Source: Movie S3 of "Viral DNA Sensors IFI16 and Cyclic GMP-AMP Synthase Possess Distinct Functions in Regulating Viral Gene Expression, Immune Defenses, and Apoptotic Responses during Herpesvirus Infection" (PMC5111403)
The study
The authors use live imaging, light-controlled proteins, proteomics and gene knockouts to ask what IFI16, a human nuclear protein that binds viral DNA, does during infection with HSV-1 or HCMV.

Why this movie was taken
To compare parts of IFI16 in human foreskin fibroblasts (HFFs). It is a series of clips with title cards. Card 3A reads: IFI16 pyrin domain fused to eGFP (PY-eGFP), HSV-1::bfp-nls, MOI 10, 0 to 4 h post infection, 2 min per frame. The virus carries a nuclear blue fluorescent protein that marks infected nuclei. Other clips should show the two HIN200 domains (HINAB-eGFP) in infected cells, and FusionRed-CRY2olig-IFI16 fusions (red). CRY2olig is a photoreceptor that self-associates in blue light; in the paper, 488-nm pulses were given every minute, with light on for min 0-10 and off for min 10-20. The last clip has a 10 µm scale bar. The order of later clips and which fusion each shows are unsure; follow the cards.

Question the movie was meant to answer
Does the distribution or brightness of each IFI16 part change over time after infection, or with blue light on and off, and if so where?

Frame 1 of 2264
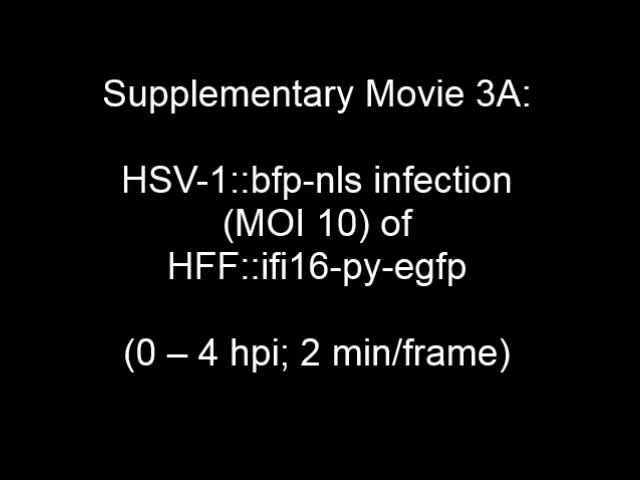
Human fibroblasts use IFI16 to detect herpesvirus DNA inside the nucleus, and this series takes the protein apart to see what each part can do. In full-length IFI16, two C-terminal HIN200 domains grip double-stranded DNA largely regardless of sequence, while the N-terminal pyrin domain binds other pyrin domains. Earlier work indicates that IFI16 molecules assemble cooperatively along DNA, and that this helps induce interferon and other cytokines and silence viral genes. HSV-1 capsids dock at nuclear pores and release their genomes into the nucleus, so the nuclear edge is where sensor and viral DNA could first meet. The virus fights back with ICP0, a ubiquitin ligase linked to IFI16 loss, although its direct role is debated.

The first test isolates the pyrin domain as PY-eGFP. Without the HIN200 domains it should not bind viral DNA directly, so any puncta would have to come from self-association or from partners such as endogenous IFI16. Nuclear BFP made from the viral genome will report which cells are infected.

No cells are visible yet: the card gives only the conditions, MOI 10 (about ten infectious particles per cell on average), followed from 0 to 4 h. The starting distribution of PY-eGFP is therefore still unknown.

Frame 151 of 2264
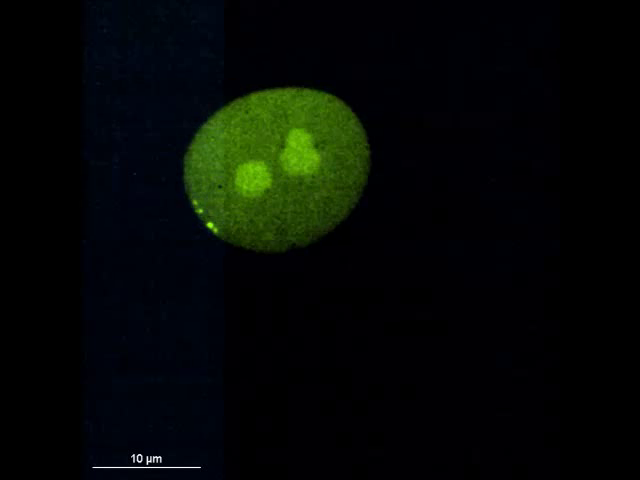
PY-eGFP has concentrated into a few puncta at one edge of this fibroblast's nucleus, assuming this is still the 3A clip. About four spots sit within roughly 3 µm along the rim, where incoming HSV-1 genomes pass through nuclear pores. The pyrin domain alone lacks the HIN200 DNA grip, so the likeliest reading is that it joins endogenous IFI16 already bound to viral DNA, or assembles with itself on such a seed. The one-sided cluster could reflect capsids arriving along microtubules from one direction. Viral DNA is not labelled and the onset of the spots was not seen, so aggregates that predate infection remain possible.

Most PY-eGFP stays spread through the nucleoplasm and is richer in two nucleoli, perhaps through a basic nuclear-import sequence carried with the domain that binds nucleolar RNA. Little lies in the cytoplasm, so import is efficient. Nuclear BFP is not clearly detectable; the faint bluish band ends at a straight edge, so it does not report infection.

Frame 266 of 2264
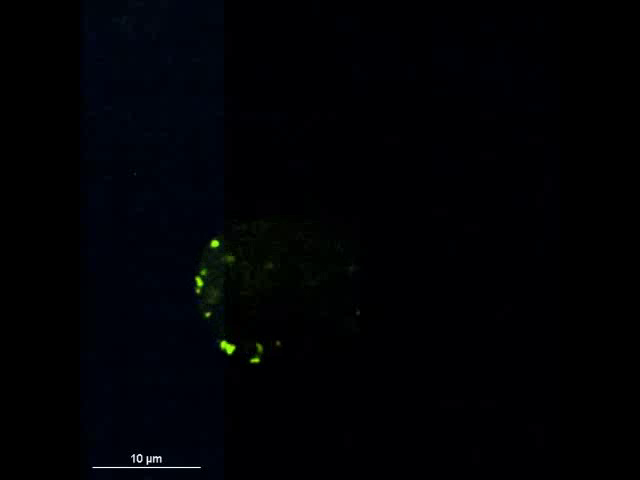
PY-eGFP assembles at the nuclear periphery while most of its dissolved pool is being lost. New puncta appear along the rim beside the original cluster and enlarge, with centres about 0.5 µm from the nuclear edge. Over the same time the nucleoplasm dims steadily, to about half by 55 min of the clip and to about a fifth by 70 min, and both nucleoli empty, so their PY-eGFP is probably loosely held. Growth at fixed sites fits pyrin recruitment, with each cluster offering more binding surface.

Transfer alone cannot explain the loss: in this focal plane the puncta gain less than a tenth of what the pool loses, although the brightest spots are clipped. Near the end the puncta start to lose signal too. Removal of the protein is therefore the likelier main process, and other work reports that ICP0 promotes IFI16 degradation through its pyrin domain (PMC6650555). Bleaching alone would not make puncta grow, and full-length IFI16-eGFP in mock-infected cells of the same study keeps its signal for over 8 h. Compression exaggerates the final darkness.

New puncta weaken the idea that all were pre-existing aggregates. A few small ones also appear on the opposite rim, so assembly is biased to one side but not confined there. BFP remains undetectable, so viral DNA as the seed is still inferred.

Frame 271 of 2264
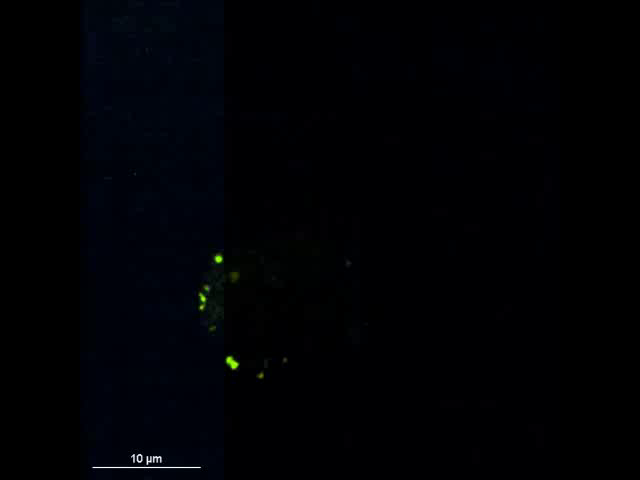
PY-eGFP assemblies at the nuclear rim have stopped visibly growing, and the smaller ones are losing signal. The bright spot at one end of the arc and the paired clump farther along change little. One of the two neighbouring puncta beyond that clump nearly vanishes, its partner shrinks, and a small spot between the main groups fades. The faint nucleolar and nucleoplasmic signal weakens too.

Because pool and small puncta fall without an obvious gain in the large ones, simple transfer into growing assemblies no longer explains the loss. Net removal of PY-eGFP, perhaps by the ICP0-linked degradation raised earlier, would fit: small assemblies would dissolve as soluble protein runs short, while large ones hold on longer. Photobleaching or slight focus drift could give the same picture, and saturation may hide loss from the brightest clumps.

The surviving puncta keep their order along the rim as the nucleus shifts slightly, so they are probably held at the nuclear periphery rather than diffusing freely.

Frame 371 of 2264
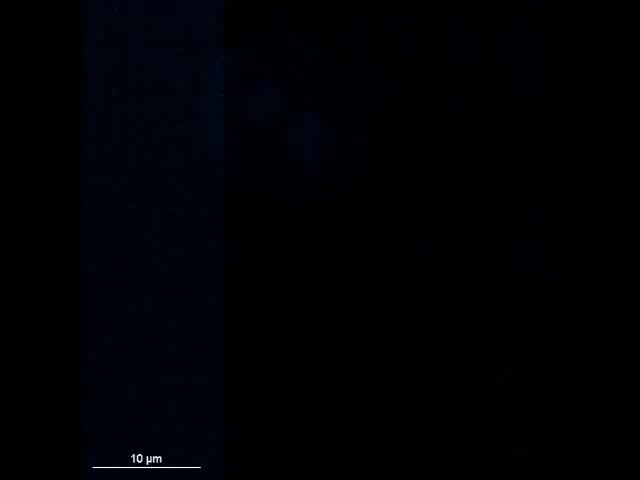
The PY-eGFP assemblies collapse: smaller puncta go first, then the large clumps shrink to three faint dots. The soluble pool does not refill, so the pyrin domain is probably being removed rather than redissolving, as expected if ICP0 promotes its degradation, which other work reports (PMC6650555). The last dots drift together by about 7 µm and keep their order, which supports their being anchored to the nucleus as it moves with the cell or stage.

The view then jumps by more than 20 µm, at about 2 h by the card's timing. Three of the rim puncta now seen have nearly the same spacings as the three dots before the jump (6.7, 3.6 and 9.6 µm against 6.8, 3.9 and 9.8 µm), turned by about 20°, so this is almost certainly the same nucleus, repositioned. The puncta come back several-fold brighter, so defocus had added to the apparent loss, but they then fade within about half an hour.

This nucleus now carries a weak BFP-NLS signal, with two brighter regions that resemble its nucleoli, where basic import sequences can bind RNA. A viral genome in this cell has therefore probably been expressed by about 2 h, after the PY-eGFP puncta formed. BFP appears only at the jump and then stays fixed, so its onset between views cannot be timed.

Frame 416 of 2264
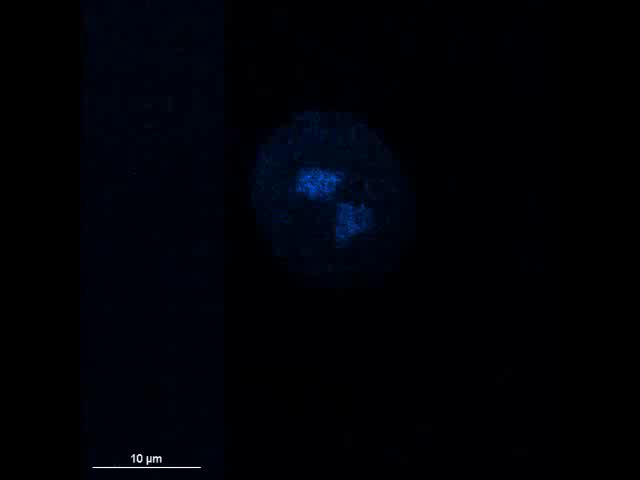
This fibroblast is now clearly expressing HSV-1 genes: BFP-NLS has accumulated in a rounded nucleus about 14 µm across, while the cytoplasm stays dark. At least one viral genome has therefore been transcribed, and its reporter translated and imported, which strengthens the earlier tentative BFP reading. The rise arrives in one step, about 1 h after the faint signal appeared, with nothing changing in between, so the step sums up to an hour of accumulation rather than showing a sudden burst.

BFP is strongest in two patches, each 2-4 µm wide, that keep roughly the same arrangement as before while the nucleus shifts about 9 µm with the cell or stage. They are most likely nucleoli, where a basic import sequence can bind ribosomal RNA. Viral replication compartments are less likely, since BFP-NLS has no known reason to bind viral DNA, but neither structure is labelled. Their blocky edges come from compression.

No PY-eGFP puncta are visible. The matching puncta and patches indicate that this is the original cell, so strong reporter accumulation follows loss of the pyrin assemblies. Early ICP0 activity followed by later reporter build-up would fit, but BFP maturation delays its signal, and bleaching could have contributed to the PY-eGFP loss.

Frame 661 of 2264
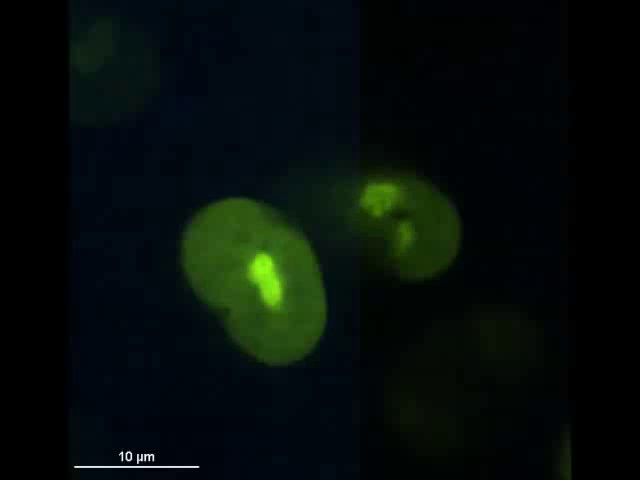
The test now switches to the other half of the sensor: fibroblasts carry HINAB-eGFP, the two DNA-gripping HIN200 domains without the pyrin domain, and will be followed from 0 to 8 h. HINAB-eGFP is spread fairly evenly through the nucleoplasm, is strongly enriched in an elongated nucleolus about 5 µm long, and forms no visible puncta at the nuclear rim. Its weak signal in the cytoplasm points to efficient import. Without pyrin contacts, HIN200 domains probably bind host chromatin transiently without assembling into clusters. However, BFP-NLS is not clearly detectable here, so the lack of puncta may simply mean infection is early.

PY-eGFP was also rich in nucleoli, so nucleolar enrichment need not require either domain; a shared basic import sequence could explain both, though HIN200 binding to nucleolar nucleic acid is possible. The neighbouring nucleus is dimmer, through lower expression or focus.

Just before the switch, at about 4 h, the 3A nucleus jumped to a new position with BFP-NLS roughly 3.5 times brighter and its nucleolus-like patches near saturation. Viral reporter expression was therefore still climbing steeply after the PY-eGFP assemblies had gone, and none had clearly returned.

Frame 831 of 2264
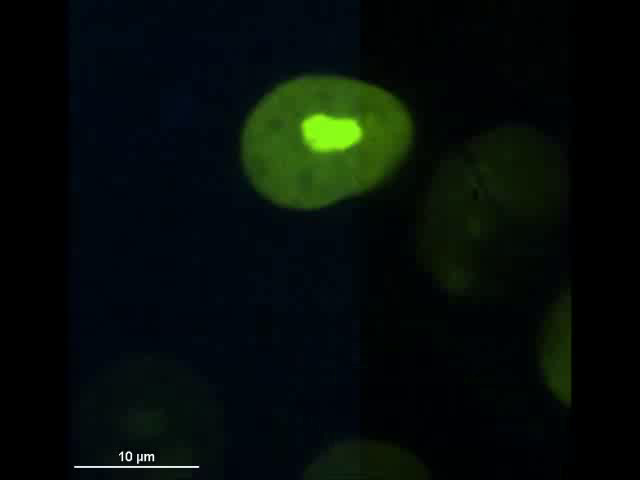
HINAB-eGFP stays as a diffuse nuclear pool with a strong nucleolar concentration, and it builds no lasting clusters at the nuclear edge. If this cell is infected, the HIN200 domains alone are not enough for visible peripheral assembly in the first 2 h: without pyrin contacts they may bind too few molecules per viral genome to see. Nuclear BFP is still not clearly detectable, however, so a lack of infection remains possible.

The nucleus and its nucleolus turn together by roughly 60°, probably because microtubule motors or cell movement rotate the nucleus as a unit. The nucleoplasm dims by about a quarter and the nucleolus by more as the nucleus slides and one side blurs; then both brighten as the main and neighbouring nuclei jump together by about 25 µm. The PY-eGFP nucleus jumped at the same point, about 2 h into its clip, so this looks like a break between imaging runs with repositioning and refocusing. The broader, brighter nucleolus is therefore not good evidence of new recruitment. Small dark regions in the nucleoplasm are probably nuclear bodies or RNA-rich areas that exclude HINAB.

Unlike PY-eGFP, HINAB-eGFP has not collapsed over the same two hours. This suggests loss may depend on the pyrin domain or assembly, but different infection states or imaging conditions could explain it.

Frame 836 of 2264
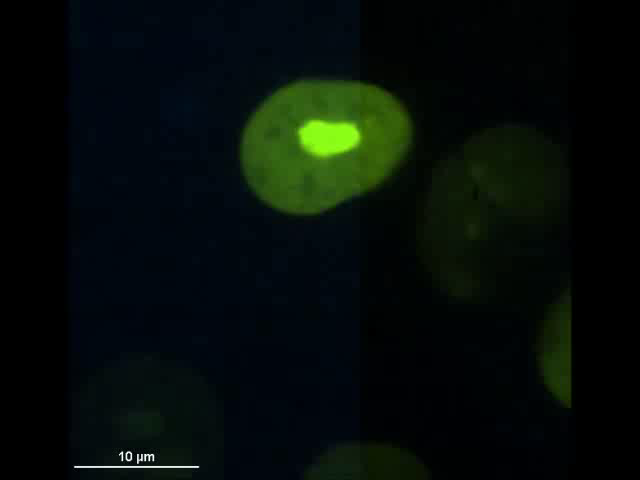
HINAB-eGFP has not visibly redistributed: the nucleoplasmic pool holds its brightness, the nucleolus keeps its shape and strong enrichment, and no puncta form at the nuclear rim. The pool therefore looks close to steady state, probably with molecules exchanging quickly between chromatin, nucleolus and nucleoplasm, although exchange itself cannot be seen here. The nucleolar signal appears saturated, so a modest gain or loss there would be hidden.

The main nucleus drifts about 0.4 µm and its upper edge flattens slightly, while the large neighbouring nucleus barely moves. This small shift is therefore probably cytoskeletal pulling on one nucleus, unlike the earlier shared jump. The nucleolus and the dark nucleoplasmic regions move with it in nearly the same arrangement, which supports their being real structures that exclude HINAB rather than noise.

Nuclear BFP is still not detectable, so infection of this cell remains unproven.

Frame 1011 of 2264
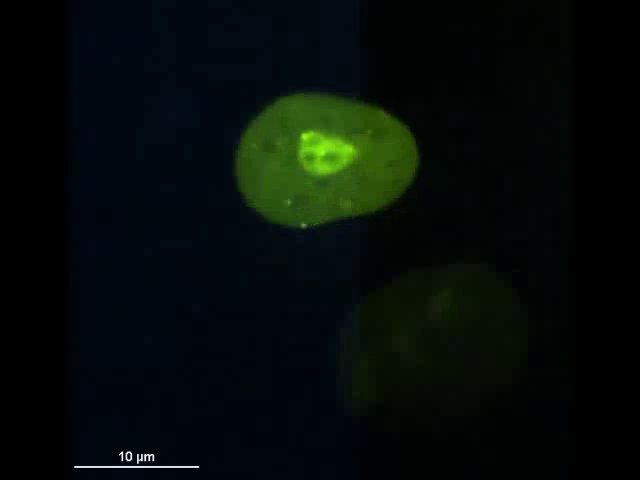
HINAB-eGFP now does form puncta, so the earlier view that HIN200 domains build no visible clusters was premature. Spots appear from about 2.5 h at opposite sides of the nuclear rim, where viral genomes would enter, followed by others along the rim, in the interior and beside the nucleolus, reaching about ten by 3.6 h. By the end several have faded, leaving about five. The HIN200 domains may bind incoming HSV-1 DNA directly, but in U2OS cells infected with an ICP0-mutant virus, DNA-binding domains without a pyrin domain formed no rim puncta (PMC6650555), so endogenous IFI16 could be recruiting them here. Interior spots might be genomes that moved inward or lie near PML bodies, where IFI16 has been reported in other work. Neither is labelled and BFP is still undetectable, so infection remains inferred.

Unlike PY-eGFP assemblies, these spots stay small and barely drain the nucleoplasmic pool, consistent with DNA binding that lacks pyrin-driven growth. Their fading could reflect release, local degradation or movement out of focus.

The nucleolus loses about a fifth or more of its signal while the nucleoplasm loses about a twentieth, exposing dark pockets inside it. Uniform bleaching alone would not do this; HINAB release, nucleolar remodelling or a focus change could.

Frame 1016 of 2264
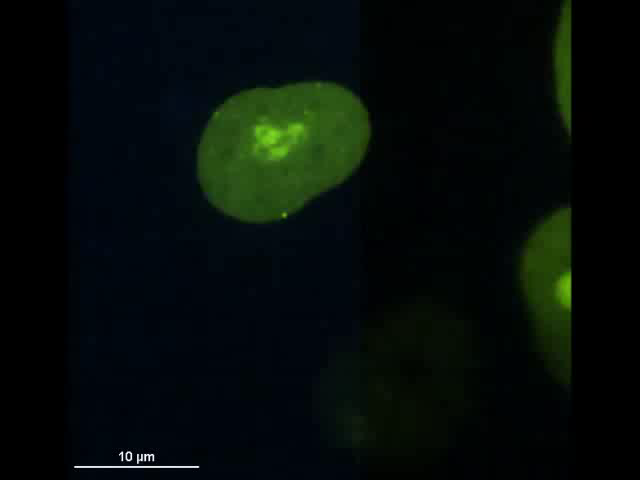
The HIN200 domains keep only their rim contacts here: one HINAB-eGFP punctum stays bright at the nuclear edge beside the shallow indentation, with faint ones elsewhere on the rim, while the interior spots are no longer visible. The bright spot keeps its place relative to the nuclear contour as the nucleus turns, so it is probably the same site held at the envelope, perhaps a viral genome near its entry pore.

The nucleolus breaks up further into lobes and loses signal, whereas the nucleoplasm changes little. A neighbour that comes into view has a compact, bright nucleolus, so general bleaching is unlikely to explain this; HINAB release or nucleolar remodelling in this cell fits better, though infection is unproven in either cell because BFP remains undetectable.

These changes arrive in one abrupt jump, with neighbours appearing at once and the two original nuclei farther apart. A time gap with refocusing is likely, so the speed of the loss is unknown, and the interior spots may simply lie out of focus.

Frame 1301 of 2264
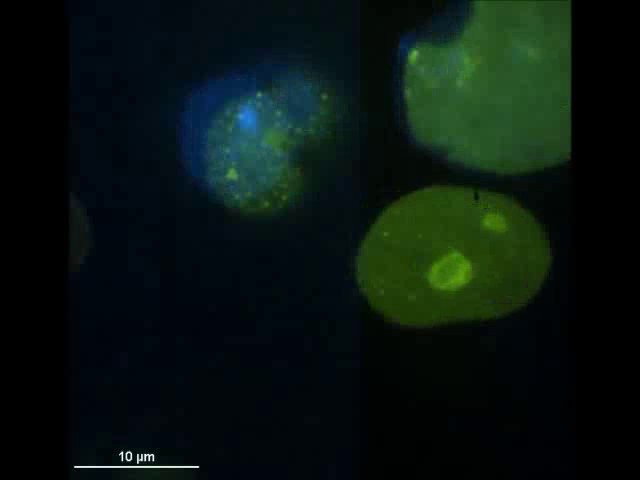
The HINAB-eGFP cell with the indented nucleus is now clearly infected: BFP-NLS first becomes detectable at about 5 h and rises strongly in two further steps, at about 6 h and 7 h. Its rim puncta preceded visible BFP, as expected if HIN200 domains meet viral genomes before reporter protein accumulates; this resolves the earlier doubt about infection.

From the first BFP step to the second, small HINAB puncta multiply from about eight to more than twenty through the nucleus, after the nucleolar signal has become compact; that signal then fades. Viral DNA probably offers new binding sites, though host nuclear bodies or aggregates could also explain late puncta. The nucleus folds into a kidney shape, perhaps from cell rounding and lamina weakening. The BFP outline comes to lie beside the HINAB outline because BFP refreshes only about once an hour while the nucleus keeps moving, so the offset is not a separate compartment and BFP onset is known only to the hour.

A second nucleus gains puncta later, then its nucleoli dim and hollow without detectable BFP, probably lagging in infection. A third gains BFP at about 6 h and keeps rim clumps. The HINAB pool holds steady alongside rising BFP, unlike the lost PY-eGFP. This fits reports that ICP0 promotes IFI16 degradation through its pyrin domain (PMC6650555), but bleaching and expression may differ.

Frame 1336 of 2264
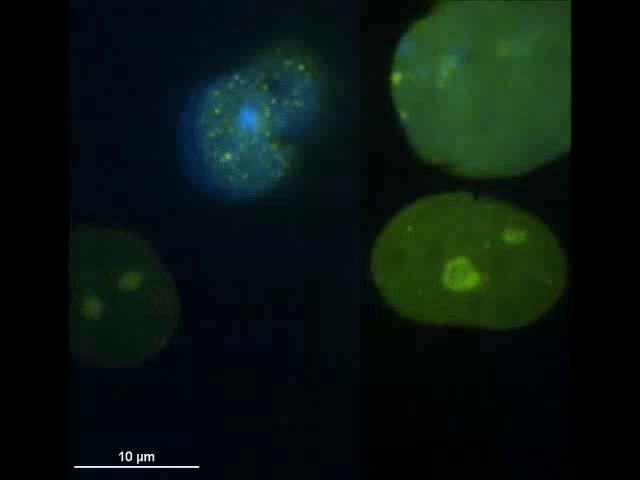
The HIN200 domains stay gathered on many small sites in the kidney-shaped, BFP-positive nucleus. The number of HINAB-eGFP puncta in view is roughly level at a little over twenty, but they become more evenly spread through both lobes as the larger clump fades. Redistribution among viral or host DNA sites would explain this, but a changing focal plane in a rounding nucleus could also reveal new spots.

The third nucleus rounds out its notch and keeps a bright rim clump and a smaller one farther along, so these are probably held at the envelope; its interior cluster blurs. The second nucleus remains BFP-negative with a few faint puncta, its large nucleolus hollow and its small one now splitting into lobes. A fourth, dim nucleus moves in with two intact nucleoli and no BFP.

The kidney-shaped nucleus keeps a BFP fringe beside its HINAB outline because the BFP layer has not refreshed since about 7 h, while the nucleus has moved by a micrometre or more. The fringe therefore does not mark a HINAB-poor region, and this interval cannot show whether viral reporter expression is still rising.

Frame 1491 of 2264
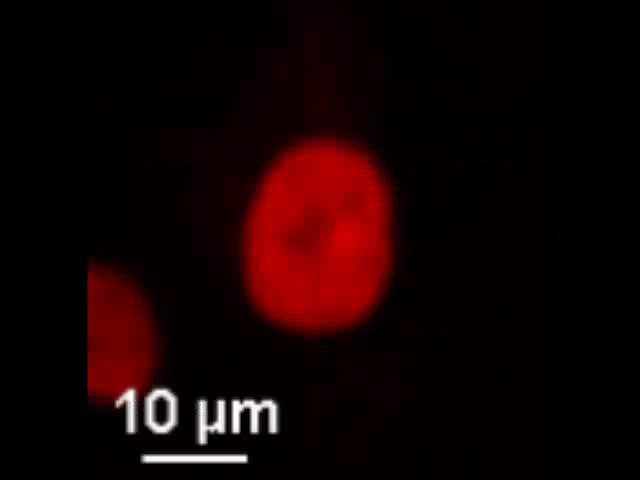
The question now shifts from viral DNA to forced assembly: can light-driven contacts alone make a nuclear protein form puncta, and do they dissolve afterwards? The card names FusionRed-CRY2olig-IFI16-NLS and no virus. The name most likely means only IFI16's nuclear import sequence, which would make this the control for CRY2olig itself, with neither pyrin domain nor HIN200 DNA grip. Blue light should make CRY2olig self-associate for 20 min, followed by 20 min of relaxation; these times differ from the 10 min phases given in the background.

The fusion is spread through a nucleus about 14 by 19 µm, with almost none in the cytoplasm and no puncta in it or its dimmer neighbour. The molecules are therefore mostly dispersed or in clusters too small to resolve. The light state is not marked, but this is within the first minutes of the clip, so activation has probably only just begun.

Two darker patches are probably nucleoli that exclude the fusion. PY-eGFP and HINAB-eGFP both accumulated there, so a basic import sequence is not always enough for nucleolar enrichment; the fusion's larger size might keep it out.

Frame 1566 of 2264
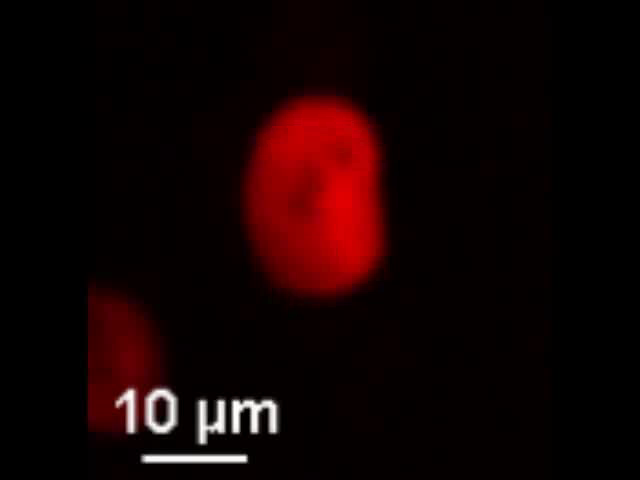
The control stays dispersed: FusionRed-CRY2olig-IFI16-NLS forms no discrete puncta in this nucleus through nearly all of the 40 min protocol. CRY2olig self-association without an IFI16 interaction domain has therefore produced only clusters too small to resolve. The response is not perfectly flat, though. Fine mottling rises slightly in the first half and eases in the second, and the neighbour develops one soft bright patch 2-3 µm wide that lasts about 15 min around the scheduled light-off before fading. These could be weak light-driven clustering or focus changes. The light state is unmarked, so the phase is inferred from the card's timing.

The fusion does become unevenly distributed, with a broad gradient building in the second half toward one long side as that side flattens and dents slightly. Light-driven clustering should give compact spots, so nuclear tilting or local thickening under cytoskeletal pressure is more likely, although chromatin redistribution is possible.

The nucleus moves about 4 µm while its neighbour slides the opposite way, which indicates cell movement rather than stage drift alone. The two dark patches keep their arrangement, supporting nucleoli that exclude the fusion.

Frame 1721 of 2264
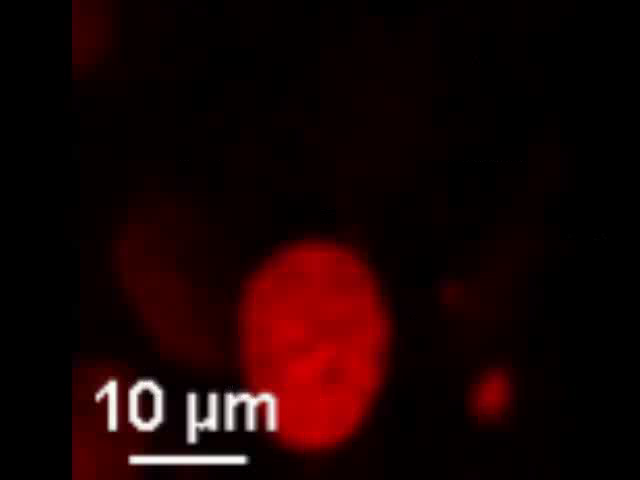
The experiment now asks whether light-driven CRY2olig contacts can cluster the DNA-gripping HIN200 domains without virus and without the pyrin domain. FusionRed-CRY2olig-HINAB is spread through a nucleus about 12 by 18 µm, with fine mottling and no discrete puncta. Chromatin binding could cause the mottling. The light state is unmarked, but this is at the start of the clip, so it serves as a baseline rather than as a failure to respond.

The previous NLS fusion stayed without puncta in its nucleus through the same protocol, so any discrete clustering here would point to the HIN200 domains.

One small dark patch is probably a nucleolus or nuclear body that excludes the fusion, whereas HINAB-eGFP accumulated in nucleoli; the larger tag may alter access. A bright body 3-4 µm across lies outside this nucleus and could be a dim neighbour's nucleolus, a cytoplasmic aggregate or a nuclear fragment. Its onset was not seen, so light cannot be credited.

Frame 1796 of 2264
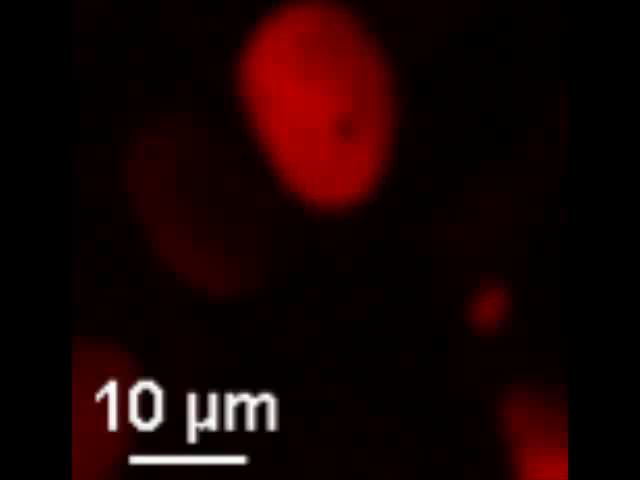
The HIN200 domains become unevenly distributed and then even out again, without forming lasting puncta. FusionRed-CRY2olig-HINAB gains coarser mottling through the first 20 min, with brighter areas around a broad dark patch. From about 23 min the nucleus becomes almost smooth, leaving one small dark hole, probably a nucleolus or nuclear body. The change falls soon after the scheduled end of blue light, so light-driven contacts that relax in the dark could produce it. The NLS control showed a similar, slight rise and fall in mottling, so this need not involve DNA binding, and a shift in focal plane as the nucleus moves could also blur chromatin texture. Either way, CRY2olig has not driven visible HINAB assemblies here.

The nucleus travels about 20 µm, while its dim neighbour and the bright outside body move only 6-8 µm the same way. Stage drift therefore explains at most part of this; the cell probably migrates, or its cytoskeleton pulls the nucleus, whose trailing end narrows. The outside body dims but stays compact, so it is a pre-existing structure rather than a growing light-induced cluster; bleaching or defocus could explain its loss.

